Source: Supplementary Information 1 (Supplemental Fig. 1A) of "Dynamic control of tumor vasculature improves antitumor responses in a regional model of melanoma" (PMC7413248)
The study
The authors give tumor-bearing mice an intravenous saline bolus followed by phenylephrine, a vasoconstrictor, watch tumor-associated vessels by intravital microscopy, and test this treatment with the drug melphalan.

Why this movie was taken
It is an example of the protocol in an anaesthetised female C57BL/6 mouse with B16 melanoma in a dorsal skin window chamber. FITC-dextran, injected into the tail vein, makes perfused vessels bright; the image is essentially greyscale. B16 tumor is darkly pigmented and covers short sections of the two larger vessels at upper right. Protocol: baseline, 500 µl saline, then two 10 µg phenylephrine doses, with about 3 min between steps. Stage labels, yellow text and arrows were added by the authors. 2.5x objective; no scale bar. Playback is stated as 2x real time; the printed clock runs from about 3 min 23 s to 16 min 24 s, so the film is probably cut into excerpts.

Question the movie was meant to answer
Does blood flow in the visible vessels differ between stages of the protocol, and if so, how?

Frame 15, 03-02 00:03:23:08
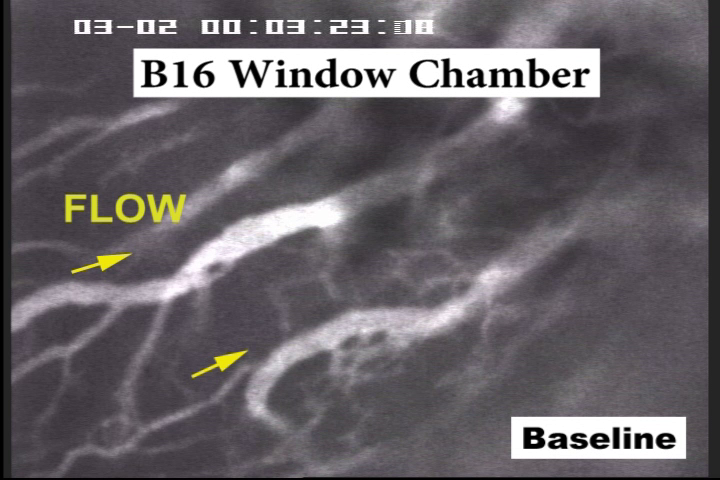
The system is the blood supply of a small B16 melanoma growing in mouse skin. FITC-dextran travels in the plasma, so its signal marks vessels that blood has reached. Several thin branches join the upper large vessel at acute angles, and it widens along the direction the authors' arrow gives. This converging pattern suggests a collecting venule, as does the irregular calibre of both large vessels, though the frame cannot prove it. Fine, tortuous microvessels lie beside the lower vessel. Toward the tumor the upper vessel dims abruptly and the lower one over about two vessel widths; pigmented cells probably mask the dextran there, so dimness need not mean poor perfusion.

Flow depends on the pressure difference across this network and on its resistance. Saline should expand plasma volume. Phenylephrine activates α1-adrenergic receptors on vascular smooth muscle, constricting normal arterioles and raising systemic pressure. Tumor vessels elsewhere often lack contractile coverage, so higher pressure could push more blood through them; alternatively, constriction of their feeding arterioles could starve them.

At baseline, before either treatment, the large vessels and many side branches are open and filled with dextran. A single frame gives no speed, and tracer can remain in slow or stagnant plasma, so baseline flow must be judged from motion within the vessels.

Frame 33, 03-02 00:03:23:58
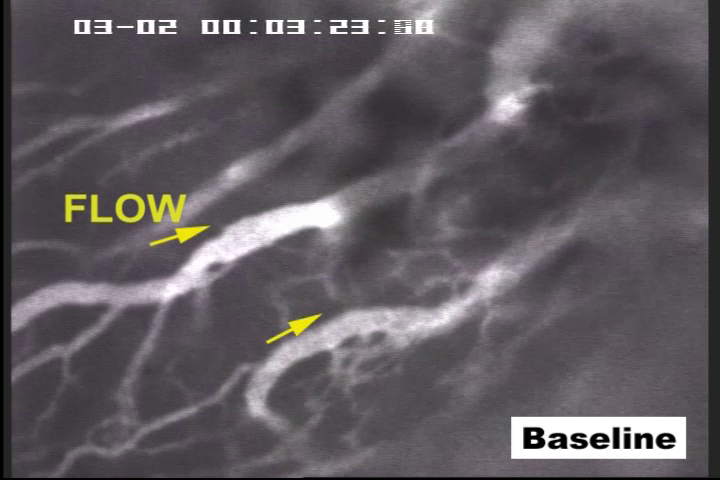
Blood runs along both large vessels toward the tumor, while the vascular bed holds its baseline state over this roughly half-second. Faint grain in both lumens, probably unlabelled red cells displacing labelled plasma, advances along them at about four to five vessel widths per second. Calibres, branches and overall dextran filling stay the same, as expected, because smooth muscle usually needs seconds to change a vessel's diameter. The grain agrees with the direction of the authors' arrows along the upstream parts of the vessels; the arrows themselves are not a measure of speed.

With the title gone, the upper large vessel can be traced as a dim course past its abrupt bright end, toward a bright spot and a broad dextran-filled vessel beyond. This strengthens the reading that pigmented tumor covers a continuous vessel. The small dark gap beside that vessel's lower wall stays fixed, so it is probably tissue between joining channels rather than a passing clump of cells.

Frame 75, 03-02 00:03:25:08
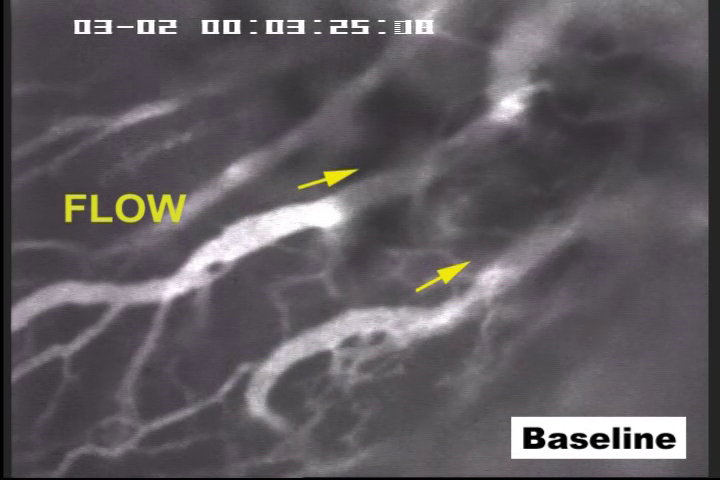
Blood keeps flowing toward the tumor in the upper vessel and in the upstream part of the lower one, at about four vessel widths per second, while the bed stays at its baseline for another second and a half. The two large vessels keep their calibre and no branch opens or closes, although this is too short to rule out the slower swings in arteriolar diameter known from other vascular beds.

The drainage pattern supports venules: grain in a thin branch runs into the upper vessel, and grain in the long thin vessel upstream of the lower vessel runs into that one. Blood therefore collects from small branches into large ones.

The authors' arrows point toward the tumor along both vessels, but the stretch of the lower vessel nearest the tumor does not follow them. Its grain moves away from the tumor at about two vessel widths per second and overlaps the oncoming stream. Either two streams meet there and leave through a branch I cannot see, or a second vessel lies over or under the first.

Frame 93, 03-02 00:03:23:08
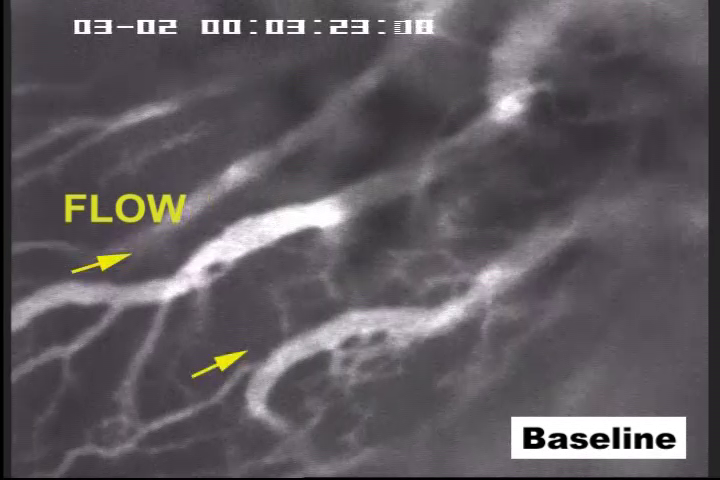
The mouse's body briefly moves the skin, but the circulation itself does not visibly change. For about a quarter-second the whole vascular bed shifts, blurs and dims together, then sharpens with the same calibres, branches and dextran filling. It is then displaced by about one vessel width away from the tumor and is still sliding when the excerpt is cut, so its return to the starting place is not seen. Perfusion could not plausibly stop and recover everywhere at once like this, and vessel constriction would not move the surrounding tissue. The likeliest cause is a breath, which in an anaesthetised mouse can be a slow, deep movement that lifts the window chamber out of focus. A muscle twitch is possible, and one event cannot show a breathing rhythm.

The printed clock then jumps back to 3 min 23 s, so the baseline excerpt is being replayed. The present vessels are those of the first note, and their match to it is not independent evidence of stability. For the later stages, flow should be compared only between such movements, when motion inside the lumens can be separated from motion of the skin.

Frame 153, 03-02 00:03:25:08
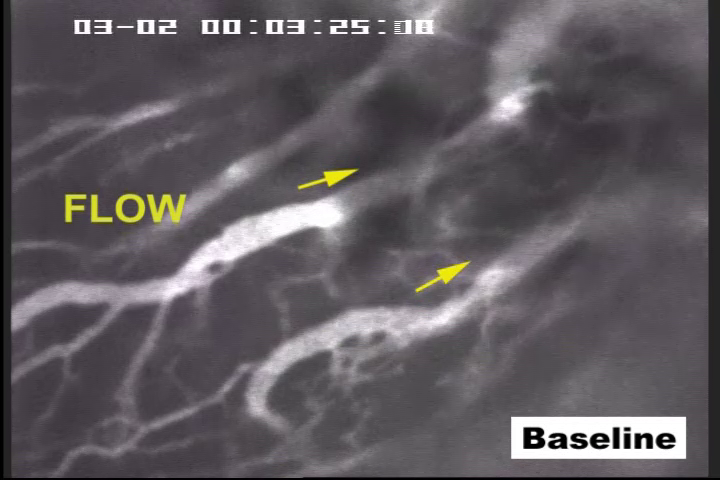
Blood flows as in the first showing during these two seconds. Because this is a replay of the same baseline excerpt, it adds no independent evidence that flow or tone is steady. Both large vessels keep their calibre, and the side branches stay filled. Grain again advances toward the tumor at about four vessel widths per second, and moves the opposite way in the lower vessel's stretch nearest the tumor. With the title absent, grain at the bright spot beyond the pigment also moves toward the tumor, against the direction in which the upper vessel's blood approaches it. Blood therefore seems to reach the pigmented region from both sides, and it need not simply pass through it.

The steady view also helps with anatomy. Thin, angular microvessels lie in the tissue between the two large vessels and appear to reach toward both, so the two drainage paths may be linked by a capillary or small-venule network. If so, blood could shift between them when pressure changes, though overlap at different depths could look the same.

The upper vessel is brightest where it is widest, just before the pigmented tumor. A deeper column of labelled plasma, or a vessel closer to the window, would explain this without faster flow.

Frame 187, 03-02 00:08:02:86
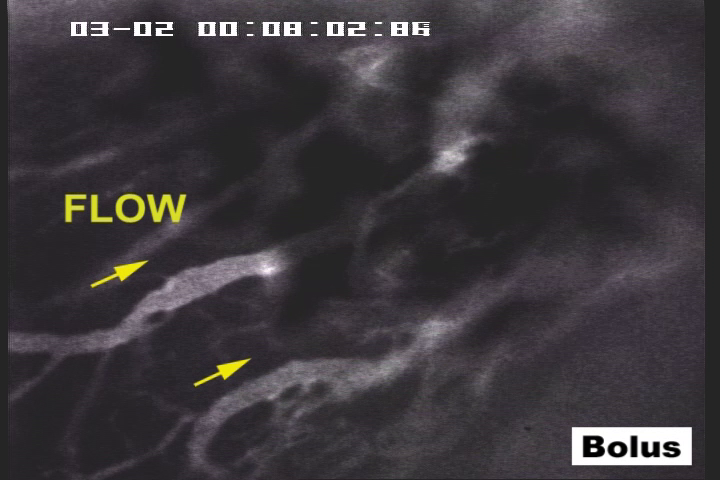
After the saline bolus, and about four and a half minutes after the last baseline view, the same vessels remain open with much weaker dextran signal. Both large vessels keep roughly their earlier calibre and landmarks, so I see no clear dilation or narrowing. Half a millilitre is large against a mouse's typical blood volume of 1.5 to 2 ml, so saline probably diluted the dextran. The tissue between the vessels, however, darkens even more in proportion than the lumens, which dilution of plasma alone would not readily do; a change in camera or lamp setting is therefore likely too. The dimming is not evidence of reduced flow.

Within the upper vessel, streaky mottling now shows where the lumen was nearly uniform. Moving red cells would fit, but less signal saturation could simply reveal them, or camera noise; this single view cannot say. The fine microvessels between the large vessels are much fainter, which could be dilution or lower camera gain rather than closure.

Just before the cut, the skin lurched at the same point of the replayed excerpt, so this is the same movement, not a second breath.

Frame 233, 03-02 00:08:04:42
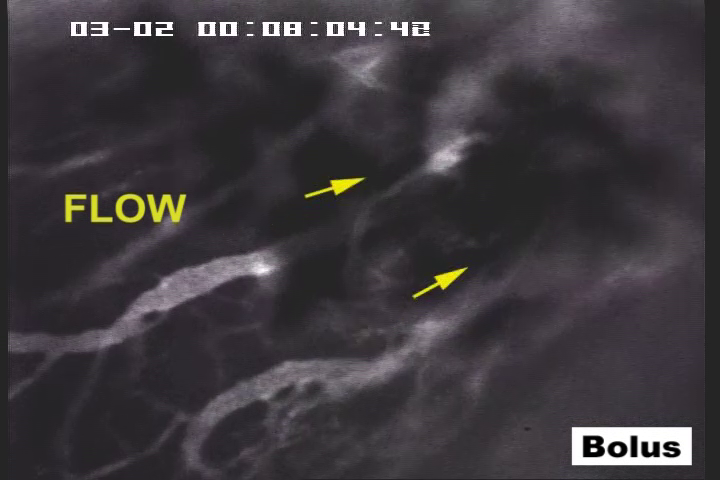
Blood still flows toward the tumor after saline, in the upper vessel and in the upstream part of the lower one. The grain in both lumens advances at roughly five to six vessel widths per second, somewhat faster than at baseline, but it changes quickly between frames and follows less clearly, so the increase is only suggestive. Grain that loses its pattern sooner would fit faster flow. Both large vessels keep their calibre and side branches, so any increase came without widening. Added volume generally raises venous return and cardiac output, and fewer red cells per volume lower blood viscosity; either could speed flow.

Near the tumor, grain in the lower vessel still moves away from it at about two widths per second, as at baseline. The authors' arrows keep the baseline direction; the grain supports them upstream but not on that stretch.

The whole bed shifts slightly together early on, which points to skin movement rather than a change in vessel tone. Thin microvessels between the large vessels can be traced faintly, so at least some still contain dextran, which favours dilution or lower signal over widespread closure.

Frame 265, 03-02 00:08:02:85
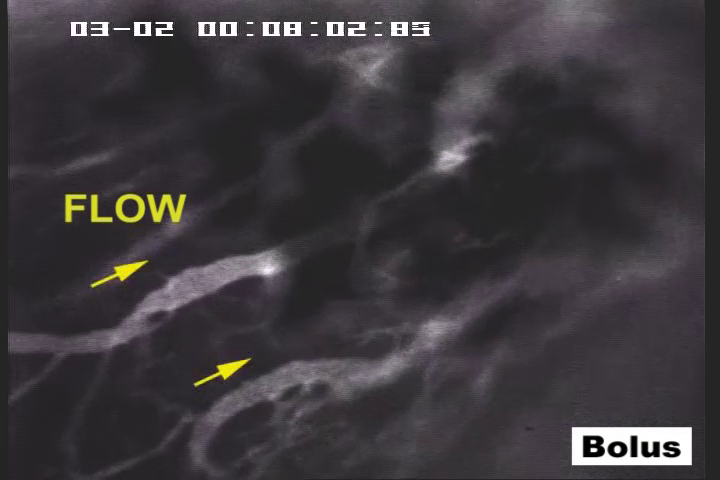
Blood keeps flowing toward the tumor in the upper vessel and the upstream part of the lower one for about one more second; then the clock jumps back to about 8 min 3 s, so the bolus excerpt is being replayed and adds no independent evidence. Both large vessels keep their calibre. In the upper vessel the grain moves at least as fast as at baseline, probably faster; in the lower one the speed is less certain.

A small branching tuft beside the lower vessel, just before the tumor, looks sharper after the first frame. Its branches keep their layout while the whole skin shifts slightly, so a change of focus is likelier than capillaries opening.

Where pigment masks the upper vessel, a thin dextran-filled vessel curves up from the tissue between the two large vessels, meets or crosses the dim course and leads to the bright spot. It is probably a small tributary or tumor-margin vessel, so part of what I earlier read as the large vessel's continuation may be this one. Grain at the bright spot moves toward the tumor, as at baseline, so the broad vessel beyond is probably delivering blood to this margin rather than draining it.

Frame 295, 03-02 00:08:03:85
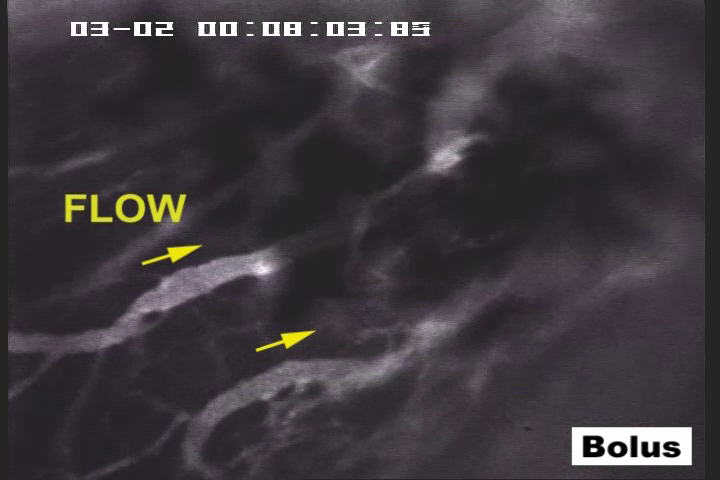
The vascular bed keeps its post-saline state through this second, which repeats moments already shown and so is not new evidence about flow. Both large vessels hold their calibre and side branches while the skin drifts slightly, carrying the vessels and the tumor-margin bright spot the same way.

During that drift, the angular microvessels nearest the tumor, between the two large vessels, become fainter, while a polygonal mesh farther upstream remains traceable to a tributary of the lower vessel. Capillaries can gain or lose flow within seconds, but a change coinciding with skin movement more likely reflects these thin vessels lying at different depths and leaving focus. The mesh supports a microvascular link between the two drainage paths without proving a connection.

Grain also briefly strengthens in tissue outside the vessels, so camera or video noise contributes to it. Noise alone does not explain the lumens, though: grain there still advances toward the tumor once the skin's drift is removed, whereas tissue grain has no consistent direction. The lumen grain therefore probably reports moving red cells. Whether saline raised their speed remains only suggestive.

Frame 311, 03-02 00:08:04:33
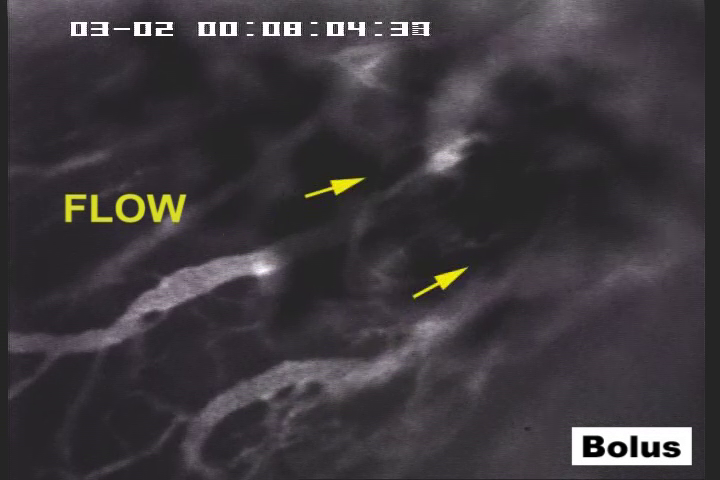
The vascular bed stays in its post-saline state over this half-second. Both large vessels keep their calibre and side branches, and because the excerpt is a replay this adds no new evidence about flow. The faint angular microvessels nearest the tumor, which had dimmed, can be traced again while the larger vessels stay the same. That supports focus or noise, rather than capillaries closing and reopening.

The authors' arrows now run past the tumor, which suggests they see each large vessel as one continuous drainage path. The grain in this excerpt does not support that near the tumor: at the bright spot, and in the lower vessel's stretch nearest the pigment, it runs against the arrows. The upper vessel's dim course does leave its bright end in line with it, but then merges visually with the thin curved vessel leading to the bright spot, so a junction and a crossing remain equally possible. Melanin absorbs blue excitation light strongly, so plasma beneath the tumor could be flowing normally yet barely fluoresce; I cannot follow flow along the dim course itself.

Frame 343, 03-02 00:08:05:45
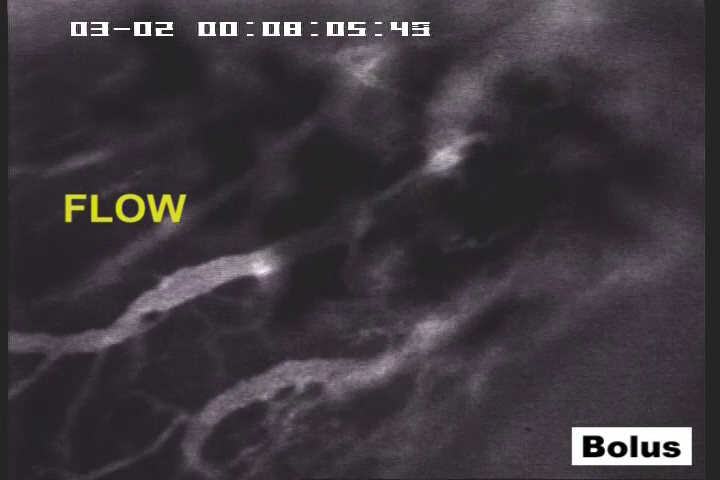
The vascular bed shows no change in tone over this last second or so of the post-saline excerpt, and as most or all of it is a replay, it adds no independent evidence about flow. Both large vessels keep their calibre and side branches. An anaesthetised mouse's heart typically beats several times a second, so several beats probably passed without visible pulsing of either wall. That fits venules, where the pulse is usually strongly damped, but small arteriolar pulsations could be below this resolution.

A small angular microvessel at the tumor margin, between the large vessels, softens at the end while its larger neighbours stay filled. The lack of matching changes elsewhere makes noise or a slight focus shift likelier than closure.

With the arrows gone, the upper vessel's dim course still reaches the thin curved vessel, without settling whether they join or cross. Grain in the upper vessel and the upstream part of the lower one still advances toward the tumor without arrows beside it, so the direction is not an effect of the overlay. Saline did not reverse or stop flow; a modest increase in speed is likely in the upper vessel only.

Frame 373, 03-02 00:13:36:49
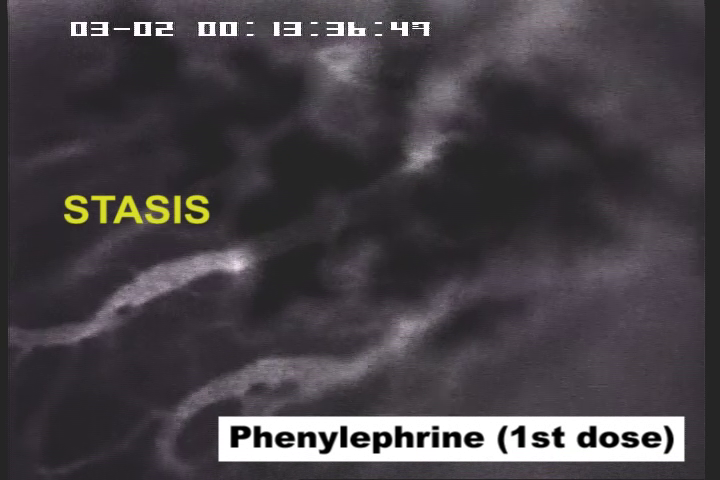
After the first phenylephrine dose, the vascular bed is still filled with dextran, but the authors now label its flow as stasis. Both large vessels keep roughly their post-saline calibre, so any stop is not explained by their collapse. If these are venules, α1-driven constriction of feeding arterioles, probably outside this view, could remove the driving pressure and leave labelled plasma standing in them. Reflex slowing of the heart as arterial pressure rises could add to this. At this moment the label favours the first note's "starved" alternative over higher pressure pushing more blood through.

Stasis itself is not proven here: less than half a second is short, and with the skin drifting I can find no reliable motion of the lumen grain in either direction. The fine microvessels, tributaries and curved vessel at the tumor margin look fainter than after saline, as reduced filling would produce. However, they blur further while the whole skin drifts, so defocus contributes, and further dextran loss over five and a half minutes could too.

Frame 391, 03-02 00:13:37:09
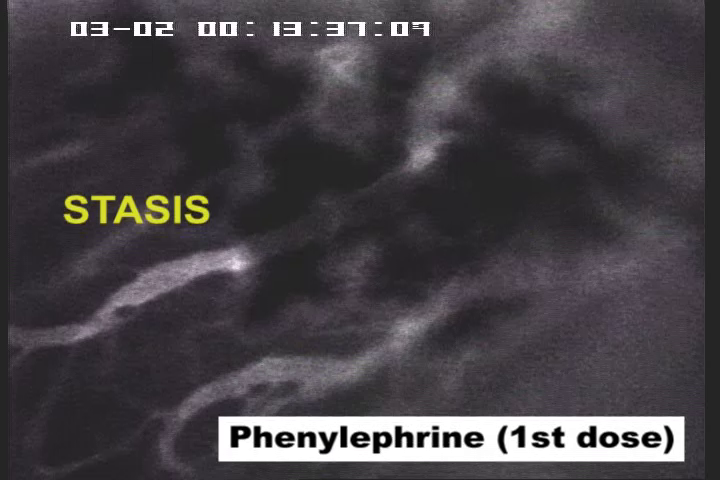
The mouse's body again throws the skin sideways, this time during the period labelled stasis. Within about 0.6 s the whole bed lurches, blurs and dims, then settles more slowly back near its starting place. The clock runs forward, so this is a separate event from the baseline movement. A second lurch of the same kind strengthens the breathing interpretation, though a twitch remains possible. If it is a breath, the mouse is still ventilating, which makes general collapse a less likely cause of any stasis than constriction of feeding arterioles.

Both large vessels return with the same calibre and dextran filling. As the skin settles, faint angular microvessels at the tumor margin become traceable again, so their earlier fainting probably reflected defocus at least partly, and they still hold some plasma. Stasis would leave these lumens filled but unmoving. During the lurch, movement of the skin swamps any movement of blood, so flow cannot be judged in this half-second.

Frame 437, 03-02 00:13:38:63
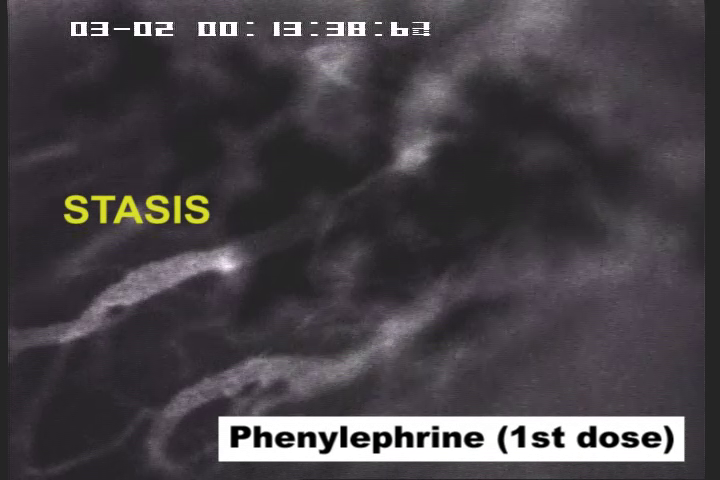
Blood in both large vessels has almost stopped. The skin finishes settling within about a quarter-second, and for more than a second afterwards the grain in the upper vessel and the upstream part of the lower one keeps its pattern instead of streaming through. It creeps toward the tumor by only about half a vessel width per second, roughly an eighth of the baseline speed, while the dark gap beside the upper vessel and its bright end stay fixed. Near-stasis is therefore visible in the blood itself. It is not quite complete, and the creep keeps the original direction; whether the preceding lurch helped to push the blood is uncertain.

Both vessels stay open and filled at the same calibre, as expected if blood has lost its driving pressure upstream rather than been squeezed out locally. In the lower vessel's stretch nearest the tumor, the earlier counter-stream can no longer be detected, which fits a stop there too, although weak signal could hide it.

The thin curved vessel at the tumor margin and the angular microvessels are traceable again. They still hold plasma, so their earlier faintness was largely defocus rather than emptying.

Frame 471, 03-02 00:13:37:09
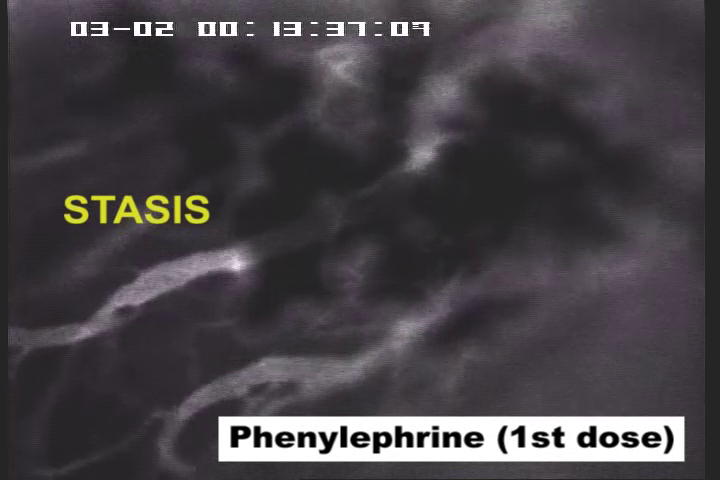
The system shows no new vascular response here: the clock jumps back to about 13 min 36 s, so the period labelled stasis is being replayed and adds no independent evidence that blood has stopped. Both large vessels are filled at the same calibre before and after the sideways skin lurch, so whatever slows flow is not visible as collapse of these vessels.

The replay shows what should not be used as evidence. The upper vessel looks coarsely granular before the lurch, then becomes smoother as the skin moves and settles. Blood need not have sped up and slowed again for this; motion blur, slight defocus and video smoothing are enough. The case for near-stasis rests instead on how long the grain keeps its pattern and how slowly it creeps once the skin is still, and this lurching half-second cannot test that.

At the tumor margin, the upper vessel's dim course and the thin curved vessel shift together and stay faintly filled, showing retained plasma but not whether it moves.

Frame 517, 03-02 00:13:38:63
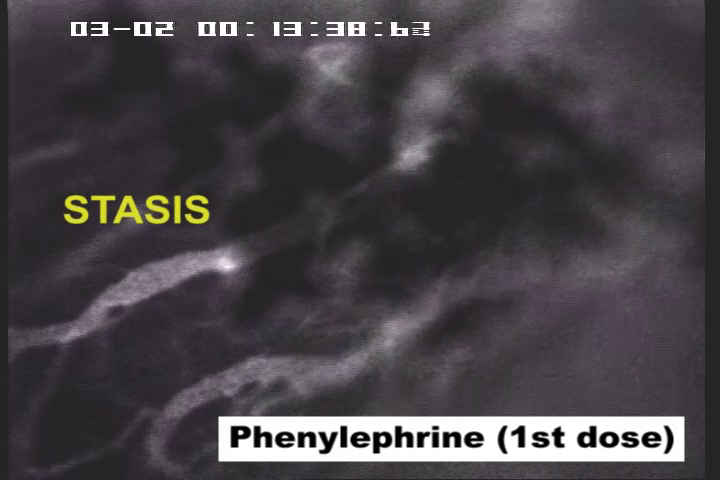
The vascular bed shows no new response: this second and a half replays the period labelled stasis, so it adds no independent evidence that blood has stopped. Both large vessels stay open at the same calibre as the skin settles back, and the grain in the upper vessel and the upstream part of the lower one again keeps its pattern, creeping only slightly toward the tumor. Compliant venules can stay filled when inflow falls, so open lumens with nearly standing blood fit arteriolar constriction upstream but do not prove it.

The settling does clarify the tumor margin. The thin curved vessel's lower limb becomes traceable, descending past the upper vessel's dim course into the tissue between the large vessels. The broad dim course cannot be followed beyond this meeting; only the thin vessel continues to the bright spot. The large vessel may drain into that narrower path, which would add resistance, or pass deeper or under thicker pigment. My first reading of a continuous large vessel therefore remains unproven, and so does any flow through this segment.

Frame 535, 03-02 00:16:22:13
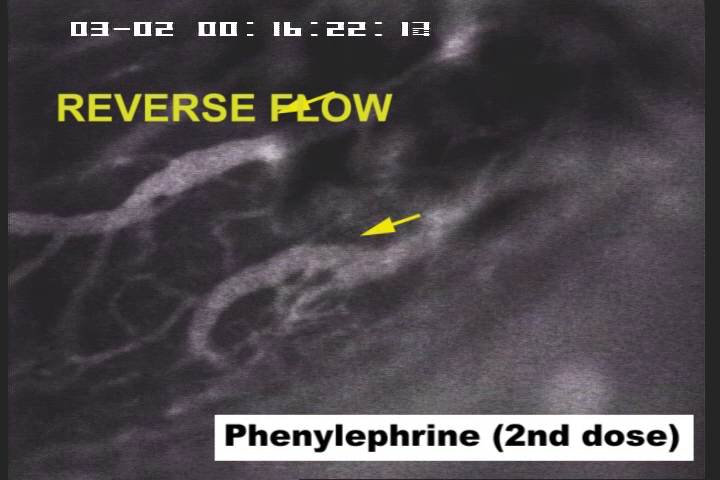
About two minutes and 43 seconds later, after the second phenylephrine dose, the authors label flow in both large vessels as reversed, with arrows pointing away from the tumor. One frame cannot confirm direction. Reversal would mean that pressure on the tumor side now exceeds pressure in the skin upstream. Constricted skin arterioles could lower the upstream pressure, while venous constriction or tumor vessels that constrict poorly could keep the other side higher. Blood would then back up through these valveless or poorly valved channels, if they are venules.

Both large vessels stay open at roughly their earlier calibre, so a changed pressure gradient fits better than local collapse or dilation. The angular microvessels and polygonal mesh between them are much clearer than during the period labelled stasis. Backflow refilling them is possible, but the whole bed has shifted and focus looks sharper, so this is not proof of restored perfusion. The mesh could offer an outlet for reversed blood.

